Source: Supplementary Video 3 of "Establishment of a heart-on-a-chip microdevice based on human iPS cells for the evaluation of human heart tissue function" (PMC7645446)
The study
The authors build layered heart tissue from cells derived from human iPS cells (cardiomyocytes, vascular endothelial cells and mural cells), thicken it by rocking culture, and mount it on a microfluidic chip to measure its function under electrical stimulation or a drug.

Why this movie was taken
It belongs to the calcium imaging part. The tissue is made from the GCaMP3-253G1 iPS line, which expresses the calcium sensor GCaMP3 (green, brighter when intracellular calcium rises). For this assay the tissue was reattached to a fibronectin-coated culture plate, not the chip, and filmed by fluorescence microscopy through a FITC filter. The experiments used field pulses (30 V peak-to-peak, 4 ms wide) at intervals from 1000 ms down to 500 ms; which interval, if any, applies to this clip is not stated. Single panel; no clock or scale bar in the frames seen, and the frame interval is not given.

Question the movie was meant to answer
Does the intracellular calcium signal of the cardiomyocytes in the tissue change over time, and if so, with what pattern?

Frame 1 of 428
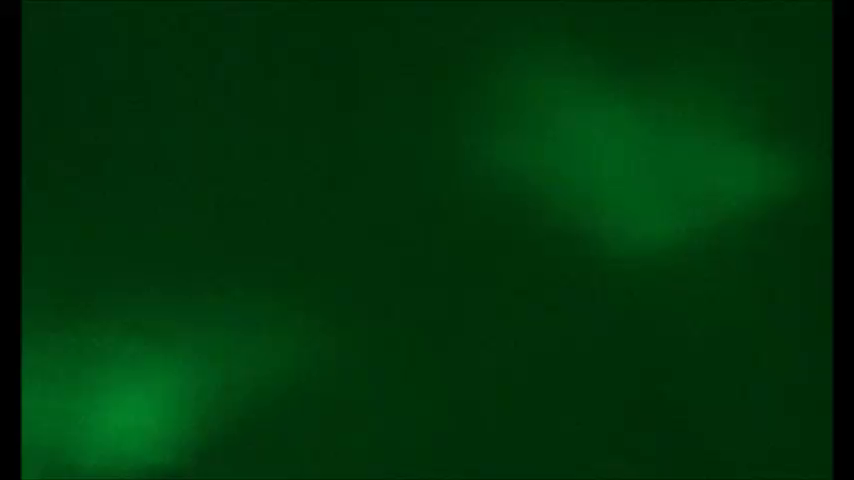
The tissue is a layered mix of human iPS-derived cardiomyocytes, vascular endothelial cells and mural cells, reattached to fibronectin. In cardiomyocytes generally, an action potential opens L-type calcium channels, and the entering calcium triggers ryanodine receptors to release more from the sarcoplasmic reticulum. Calcium then binds troponin C and the cell contracts; SERCA and the sodium-calcium exchanger clear it and the cell relaxes. In iPS-derived cells, which are usually immature, entry across the membrane probably carries more of the load. Gap junctions pass the excitation on, so a coupled sheet should flash together. GCaMP3 reports the calcium step, not voltage or force, and follows it with some delay. The movie asks whether this signal cycles, and how regularly.

In this frame GCaMP3 glows from two separate patches, a broad dim one and a smaller, brighter one, with little signal between them. The patches probably mark thicker or cardiomyocyte-rich tissue, and their blur, likely from out-of-focus light in a thick sample, hides single cells. The brighter patch may hold more sensor-expressing cells or more calcium; one frame cannot separate these. Nor can it show whether the tissue is resting or partway through a transient, so this is only a reference level for each patch.

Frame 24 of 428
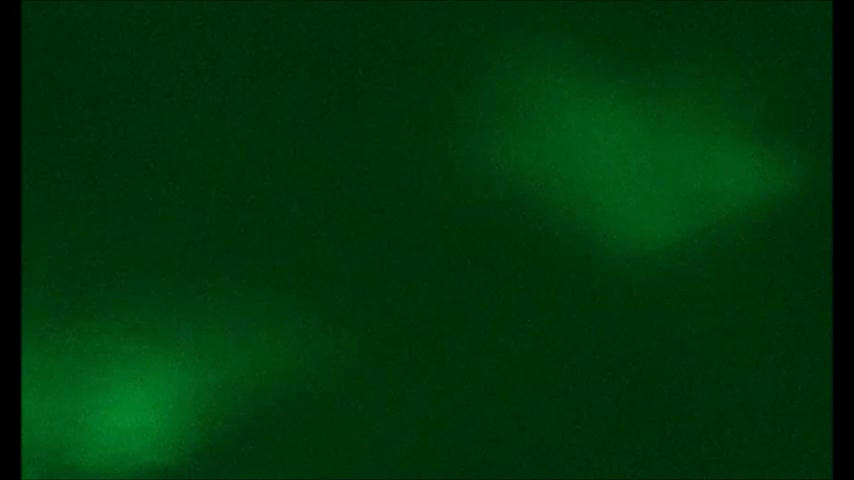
The cardiomyocytes show no calcium transient over this interval: GCaMP3 stays at its starting level in both patches, and the slight grain that appears is no larger than noise. Their outlines also hold still, so there is no visible contraction. The tissue is probably in diastole, between beats, with SERCA and the sodium-calcium exchanger holding cytosolic calcium low and the remaining glow coming from the sensor's resting fluorescence. A steady plateau of raised calcium would look the same until a rise or fall is seen.

The brighter patch keeps its lead over the broad one, which makes it unlikely that the first frame simply caught it at the peak of a brief transient. More sensor or thicker tissue there is the likelier explanation, though a lasting difference in resting calcium remains possible. With no frame interval given, this quiet stretch cannot yet be converted into a beat rate or matched to a pacing interval.

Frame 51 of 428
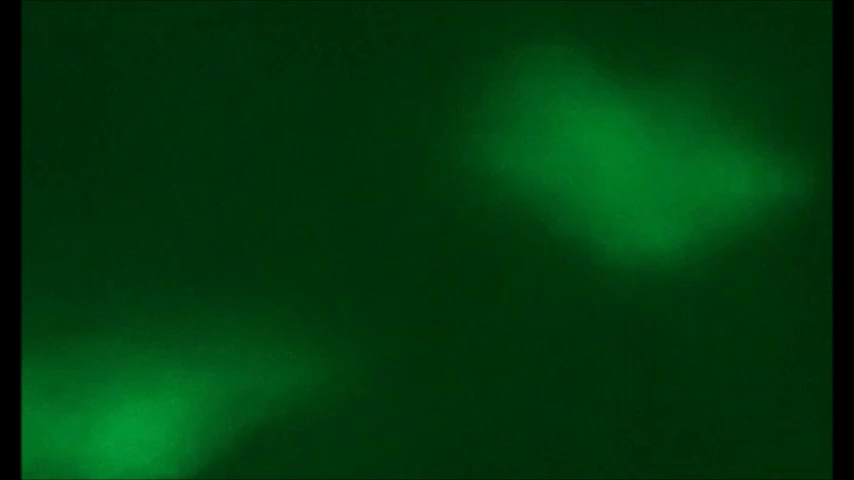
The cardiomyocytes have fired a calcium transient: GCaMP3 rises strongly through the whole broad patch and more modestly in the smaller one, while the area between stays dark, so stronger illumination is an unlikely cause. The signal stays at its resting level through frame 50, which supports the earlier diastole reading and argues against a raised plateau. Excitation has probably opened L-type channels and triggered sarcoplasmic reticulum release faster than SERCA and the exchanger can clear it.

The smaller patch also shifts bodily toward the near edge of the field, and the broad patch moves the same way by about a quarter as much. This fits contraction, with tissue shortening or being pulled by its neighbours, though motion and focus may add to the brightness change. Calcium and movement both appear in one step at frame 51, after a run of nearly identical images, so the upstroke itself is not resolved and this beat cannot show which came first.

Both patches are raised together, suggesting electrical coupling or a shared pacing pulse, but which rose first is unresolved. Nor can one rise show whether this is the peak, or whether the beat is paced or spontaneous.

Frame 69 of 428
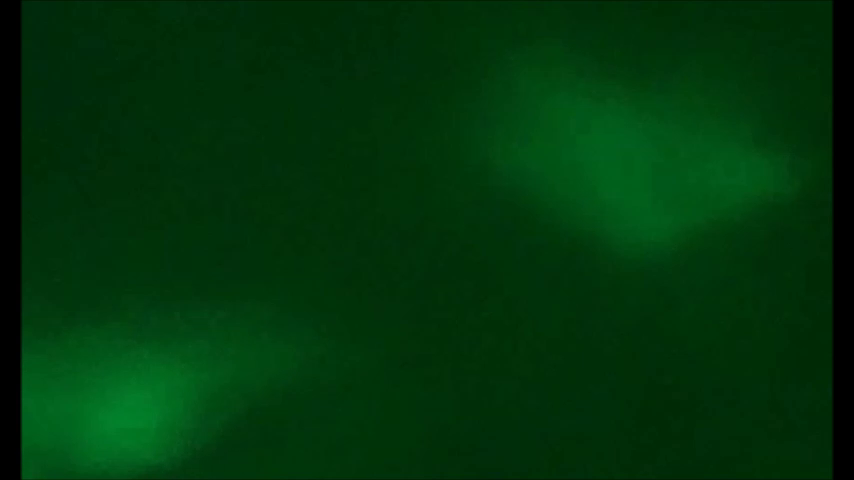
The cardiomyocytes are now clearing calcium. GCaMP3 gains slightly to a crest near frame 54, then fades in both patches, slowly at first and steeply after about frame 60. By frame 69 most of the rise has gone. SERCA is probably pumping calcium back into the sarcoplasmic reticulum while the sodium-calcium exchanger expels the rest. Bleaching is unlikely, since the signal was stable through the earlier quiet stretch. GCaMP3 is a slow sensor: in beating neonatal cardiac myocytes its signal took about three times as long to decay as that of a faster variant [PMC4630588], so the true calcium fall may be earlier and steeper than this fade.

The smaller patch moves back from the edge of the field from about frame 63, as the fade steepens, and has essentially recoiled by frame 69. That supports the contraction reading: as calcium leaves troponin C, the tissue relaxes and recoils. Recoil starts after the calcium signal has begun to fall, then keeps pace with it rather than waiting for its end.

The two patches fade roughly together, consistent with coupling or a shared pulse. The movie has now shown a rise and most of a fall, but rhythm needs a second transient.

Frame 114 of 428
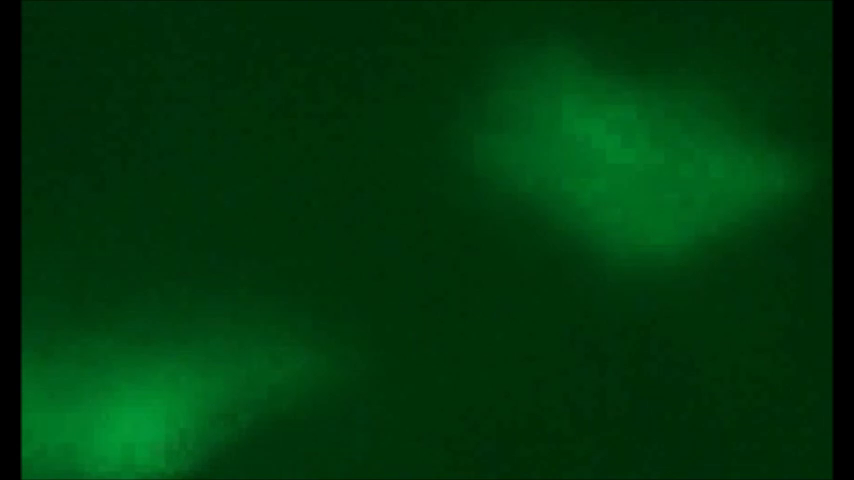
The cardiomyocytes have finished one calcium cycle and fired a second transient. GCaMP3 first keeps fading, more and more slowly, and from about frame 78 settles into a dim, nearly flat diastolic level in both patches. That levelling is expected as SERCA and the sodium-calcium exchanger run low on cytosolic calcium to remove, with the sensor's slow calcium release stretching the tail.

At frame 111 GCaMP3 climbs again in both patches, and by frame 114 it has regained most of its earlier height, in less time than the preceding fade took. Fast release followed by slower clearance would explain this asymmetry. The dark area between them barely changes, and the blocky bright spots are compression, not calcium hot spots. The smaller patch has hardly moved at frame 111, when calcium is already rising, but by frame 114 it has shifted well toward the near edge. Here the order is resolved: contraction follows calcium.

The signal therefore recurs, with a diastolic pause between beats. The raised signal first appears at frames 51 and 111, about 60 frames apart, though the first upstroke was not resolved. Regularity needs a third, and pacing remains undecided.

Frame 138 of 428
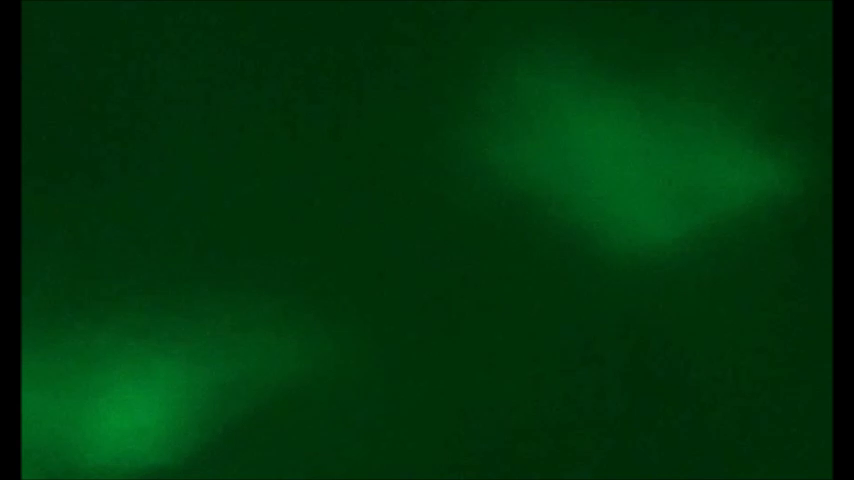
The cardiomyocytes complete the upstroke of their second calcium transient and are now well into clearing it. GCaMP3 gains the last part of its rise by about frame 117, stays nearly level until about frame 125, then fades continuously and is still falling at the end. The rounded top is probably where SERCA and sodium-calcium exchanger removal overtakes calcium entry and release, blurred by the sensor's slow kinetics. The smaller patch dims in step but less strongly, perhaps because more of its glow is constant background.

The smaller patch moves furthest toward the near edge during the crest and starts back as the fade begins, near frame 126. It is half recoiled by about frame 130, slightly before the calcium signal is half gone, and almost back by frame 138 while GCaMP3 is still clearly above rest. Relaxation thus begins with the fall in calcium and finishes before the sensor does, as expected if myofilaments let go of calcium faster than GCaMP3 reports its removal.

The second beat thus follows a fast rise, short crest, slower fall and recoil during the fall. The two crests lie roughly 65 to 70 frames apart, but one interval cannot establish regularity or distinguish pacing from spontaneous beating.

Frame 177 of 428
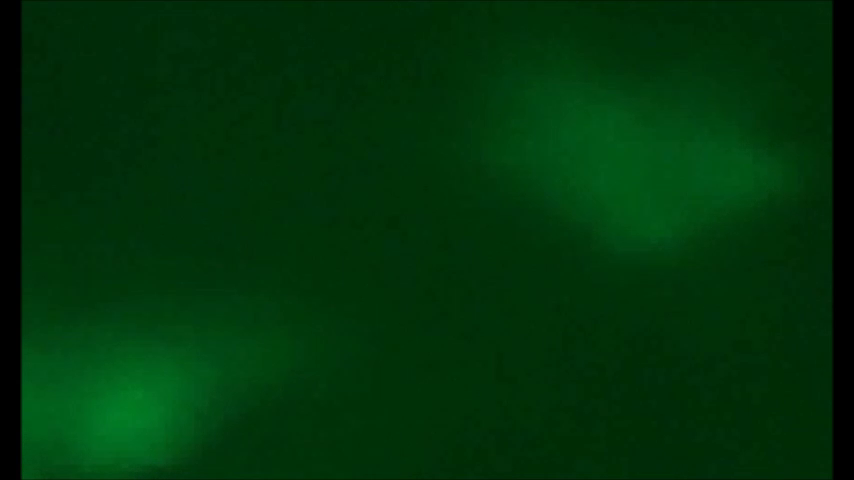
The cardiomyocytes finish clearing the second transient and rest in diastole. GCaMP3 fades a little further early in the interval, mainly in the broad patch, then stays nearly flat to the end; slight differences between late frames are no larger than noise. SERCA and the sodium-calcium exchanger have probably brought cytosolic calcium to where removal balances leak and entry, with the sensor's slow calcium release stretching the last of the fade.

Neither patch shifts clearly once the signal is flat, so the tissue has probably relaxed. The smaller patch stays brighter even at rest, again favouring more sensor or thicker tissue there.

No extra calcium release interrupts this pause in either patch, so there is no visible sign of early after-beats, though small local events could be lost in the blur. If the roughly 70-frame spacing holds, a third crest should come near frame 190. Arrival then would support a regular rhythm, but would not by itself show pacing.

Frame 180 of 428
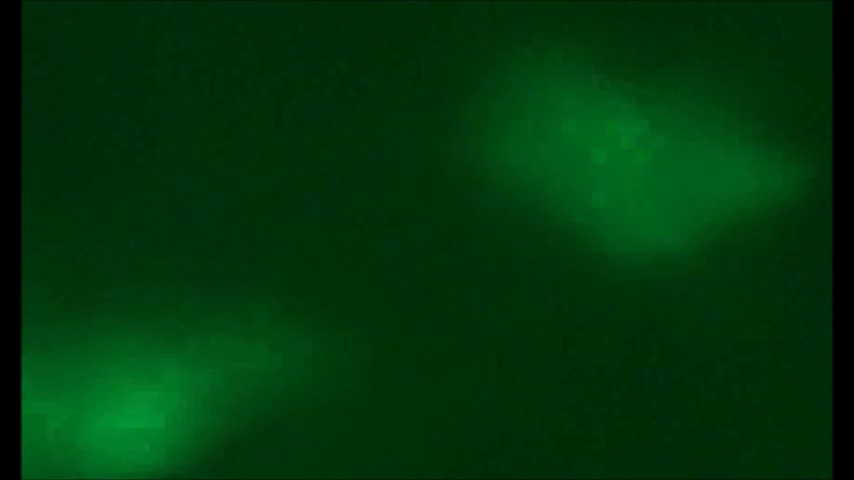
The cardiomyocytes have fired a third calcium transient, ending the diastolic pause abruptly. GCaMP3 is still at its resting level in both patches one frame into the interval. Two frames later the broad patch is about halfway to its earlier crest, while the area between the patches stays dark. Such a sharp start fits an action potential opening L-type channels and triggering sarcoplasmic reticulum release together in many cells, rather than a slow calcium leak.

Both patches start within one image step. New images arrive only about every three video frames, so a lag shorter than that, or a fast wave, could be missed; no wave is seen crossing the broad patch. The smaller patch is further along its own rise, at about two thirds of its earlier height, and so may lead slightly, although sensor saturation in its bright tissue could give the same impression. Fast gap-junction conduction or a shared field pulse would both look much like this. The blocky spots are compression, so they do not mark a site of origin.

The smaller patch has shifted only a little, as expected if contraction lags calcium. The signal is probably still rising, and this onset suits the crest predicted near frame 190, but the crest itself is needed to test regularity.

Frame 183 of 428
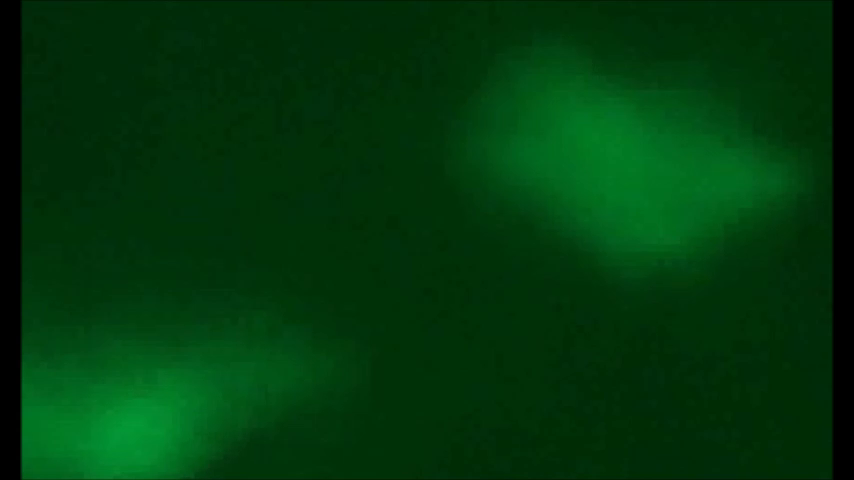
The cardiomyocytes are still in the upstroke of the third transient, with calcium entry and release outpacing SERCA and the exchanger. GCaMP3 brightens clearly across the whole broad patch, again with no front crossing it, while the tissue between the patches stays dark.

The smaller patch now shifts strongly toward the near edge, having moved only a little when its signal first rose. Its peak brightness changes little, so here movement is the clearer sign. Contraction thus becomes obvious after calcium has started rising, consistent with calcium needing to bind troponin C and the tissue then needing to take up load. The broad patch also shifts the same way, by about a quarter as much, so both patches probably belong to tissue that is mechanically linked or is being pulled in one direction.

The signal holds almost unchanged for two frames and then jumps in one. That is a repeated image, not a two-step calcium release. The crest is not yet established.

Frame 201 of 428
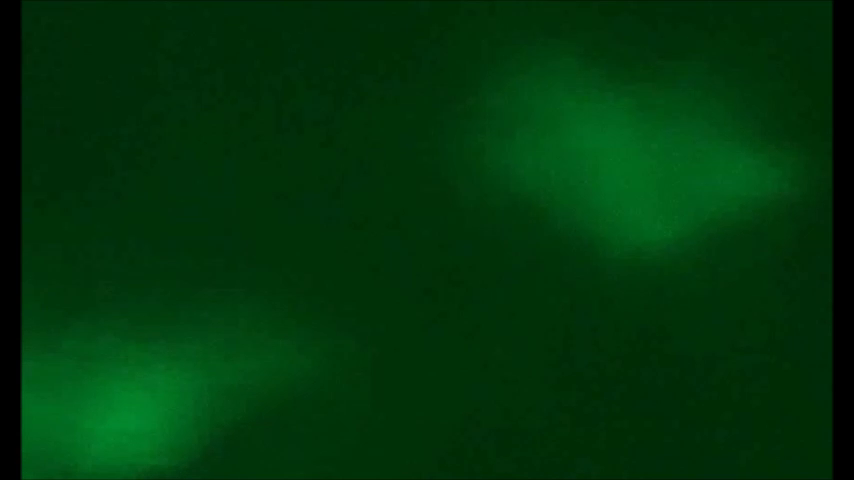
The cardiomyocytes reach the crest of their third calcium transient and begin clearing it. GCaMP3 barely rises further in the broad patch, holds near its maximum until about frame 189, then fades steadily in both patches and is still well above rest at the end. On this short crest, calcium entry and release are probably just matched by SERCA and the exchanger, after which removal wins; the sensor's kinetics also round the top.

The smaller patch stays displaced toward the near edge through the crest and early fade, then recoils in the last few frames. For a third time relaxation trails the start of calcium decline, as expected if the myofilaments release calcium before the tissue recoils.

The crest falls close to the predicted frame 190, so two successive intervals of roughly 70 frames now support a regular rhythm. Field pulses or a steady intrinsic pacemaker could both produce it, and without a frame interval the rate stays unknown.

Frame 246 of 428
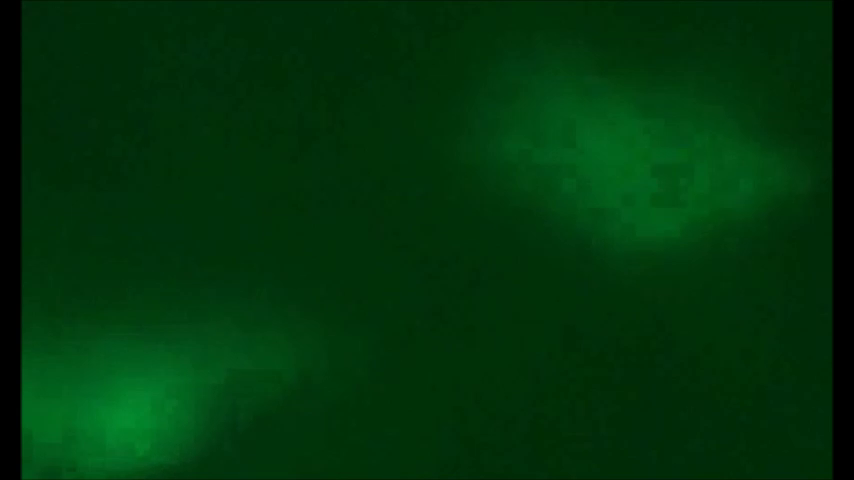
The cardiomyocytes finish clearing their third transient, pass through diastole and start a fourth. GCaMP3 fades quickly at first and then more slowly in both patches until about frame 223. It stays nearly flat through frame 239, with no extra release in the pause, so SERCA and the sodium-calcium exchanger have probably again brought removal into balance with leak and entry.

By frame 246 GCaMP3 has risen in both patches by roughly a fifth to a quarter of a full transient, as expected if another action potential has triggered calcium release. Dark blocks within the broad patch are compression lag, not silent cells. The smaller patch has barely moved toward the near edge, so contraction again seems to trail calcium.

The first raised images of the third and fourth beats, at frames 180 and 246, lie about 66 frames apart, give or take one image step of three frames. That agrees with the earlier crest spacing. The rhythm remains near-regular, but this timing is too coarse to reveal small beat-to-beat variation, which might have helped separate pacing from spontaneous beating.

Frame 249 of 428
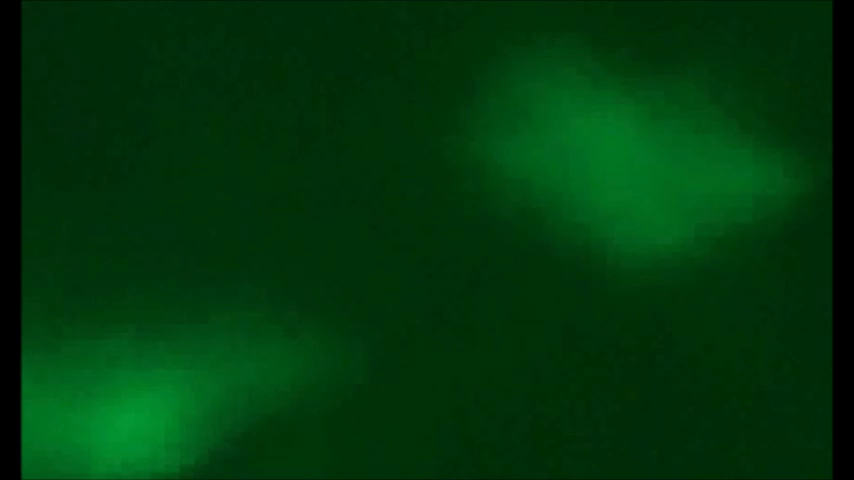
The cardiomyocytes are still in the upstroke of their fourth calcium transient, with entry and release outpacing SERCA and the sodium-calcium exchanger. GCaMP3 climbs strongly across the whole broad patch within three frames, while the area between the patches stays dark. No front is seen crossing the broad patch, so its cells are probably activated close together by fast gap-junction conduction or a shared pulse, although a quick wave could be missed at this sampling. The dark blocks seen there earlier have filled in, supporting compression lag rather than silent cells.

The smaller patch brightens by about as much, in both its core and its dimmer flank, and is already close to the level of its earlier crests while the broad patch has further to go. It now shifts clearly toward the near edge, about half as far as in earlier beats, having barely moved at the rise's first appearance. This repeats the third beat's order and suggests that force again builds after calcium reaches troponin C. The crest is not yet established, so this interval adds little about regularity or pacing.

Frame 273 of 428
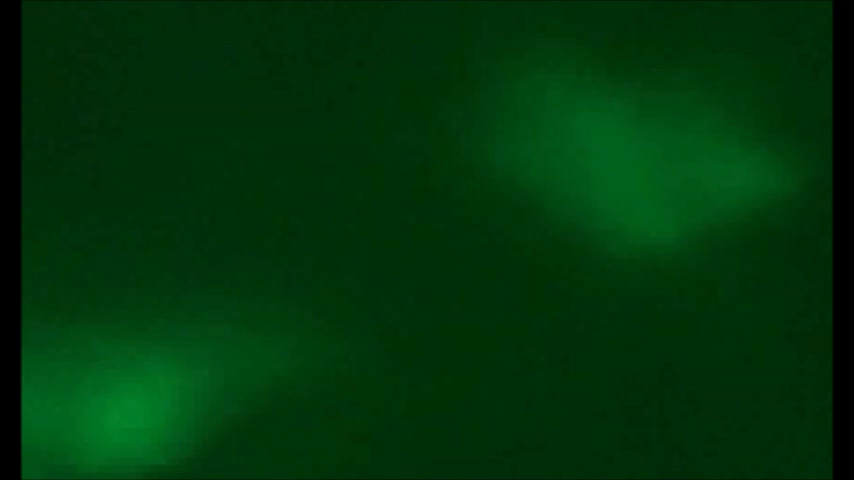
The cardiomyocytes crest in their fourth calcium transient and pass into clearance. GCaMP3 in the broad patch gains a little more until about frame 257, is slightly lower by frame 261, then fades steadily in both patches as SERCA and the sodium-calcium exchanger probably overtake entry and release.

The smaller patch moves furthest toward the near edge around frames 257 to 261, holding there as the fade starts, and has recoiled almost to its position early in the upstroke by frame 273. If the earlier beats are a guide, GCaMP3 has still to fall further, so the tissue has largely relaxed while the sensor remains bright. Slow calcium release from GCaMP3 could explain this, as could cytosolic calcium that is still raised but too low to sustain force.

This crest follows the third by roughly 70 frames, so three similar intervals strengthen the case for a regular rhythm. A steady intrinsic pacemaker would still fit as well as field pulses.

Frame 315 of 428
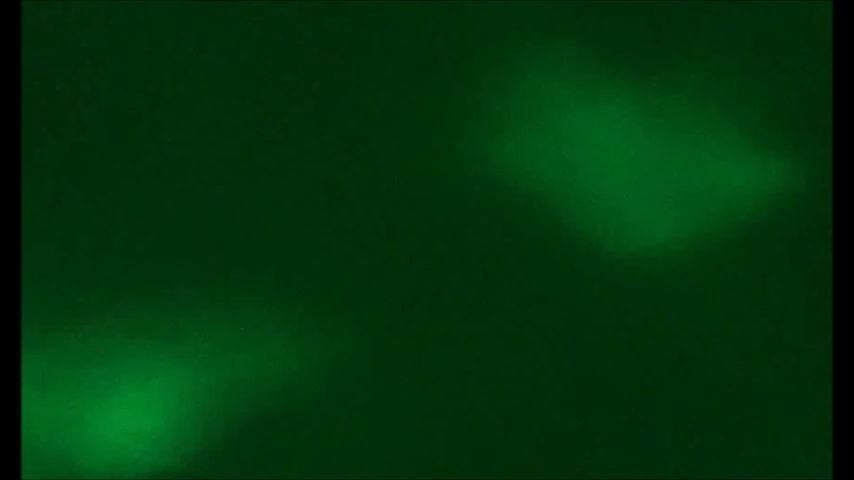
The cardiomyocytes finish clearing their fourth transient, rest in diastole and start a fifth. GCaMP3 fades at a decreasing rate in both patches until about frame 294 to 301, then stays nearly flat through frame 308 with no extra release. SERCA and the sodium-calcium exchanger have probably balanced leak and entry again. The smaller patch barely moves during this remaining fade, which supports the earlier view that the tissue had largely relaxed while the sensor was still bright.

By frame 315 GCaMP3 is higher in both patches, probably from a new action potential triggering calcium release. The smaller patch has not clearly shifted, so contraction again seems to lag. The rise looks stronger on one side of the broad patch, but compression makes that weak evidence for an origin.

From the third onset to the fifth, two cycles span about 135 frames, give or take one image step, or 66 to 69 per beat. This keeps the rhythm near-regular, without separating pacing from spontaneous beating.

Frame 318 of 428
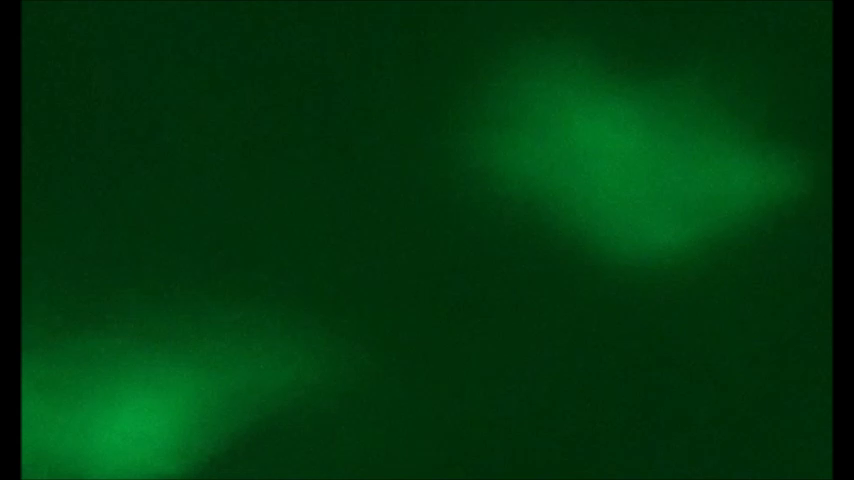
The cardiomyocytes are in the upstroke of their fifth calcium transient, with entry and release still outpacing SERCA and the sodium-calcium exchanger. GCaMP3 climbs strongly through the whole broad patch in three frames and more modestly in the smaller one, mainly along its dimmer flank, while the tissue between stays dark. The one-sided bias seen at onset has largely evened out, which fits compression lag, although a fast wave finishing between these frames would look the same.

The smaller patch, which had not clearly moved when the signal first rose, now shifts toward the near edge. Movement has again become visible within a few frames of the calcium rise, as in the third and fourth beats, so the coupling from calcium to force appears consistent from beat to beat. The broad patch's apparent widening could be brightening alone. The crest is not yet established, so this interval adds nothing new on rhythm or pacing.

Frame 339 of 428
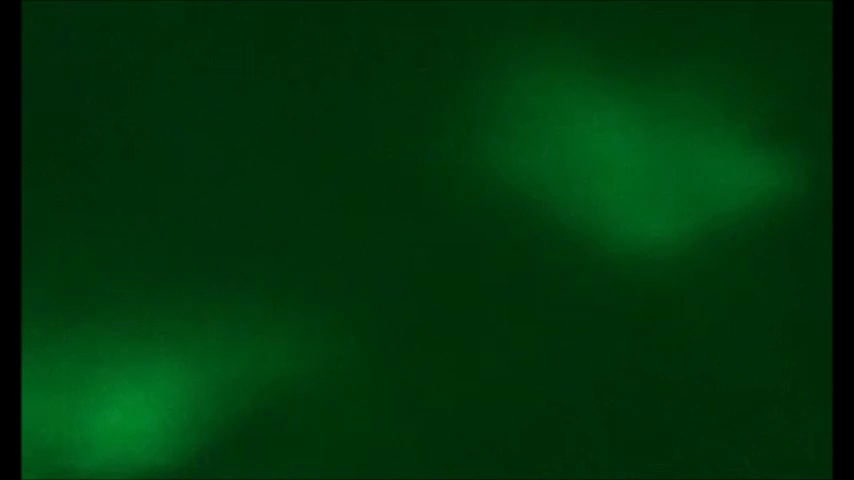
The cardiomyocytes crest in their fifth calcium transient and move into clearance. GCaMP3 in the broad patch gains slightly until about frames 321 to 325, then fades with gathering speed in both patches, most clearly after frame 332, as SERCA and the sodium-calcium exchanger probably outpace entry and release. The broad patch dims throughout with no front crossing it, so its cells seem to clear calcium together, within the limits of blur and sampling.

The smaller patch moves furthest toward the near edge around frames 325 to 329, just after or during the crest. It eases back slowly at first, then recoils more in the last few frames while GCaMP3 is still fading. The broad patch shifts the same way by about a third as much and is furthest displaced a few frames later, near frame 331. Relaxation thus lags the start of calcium decline for a fifth time, and the two patches seem to be pulled along by linked tissue rather than moving independently.

This crest follows the fourth by roughly 68 frames, so four similar intervals support a near-regular rhythm; pacing remains undecided.

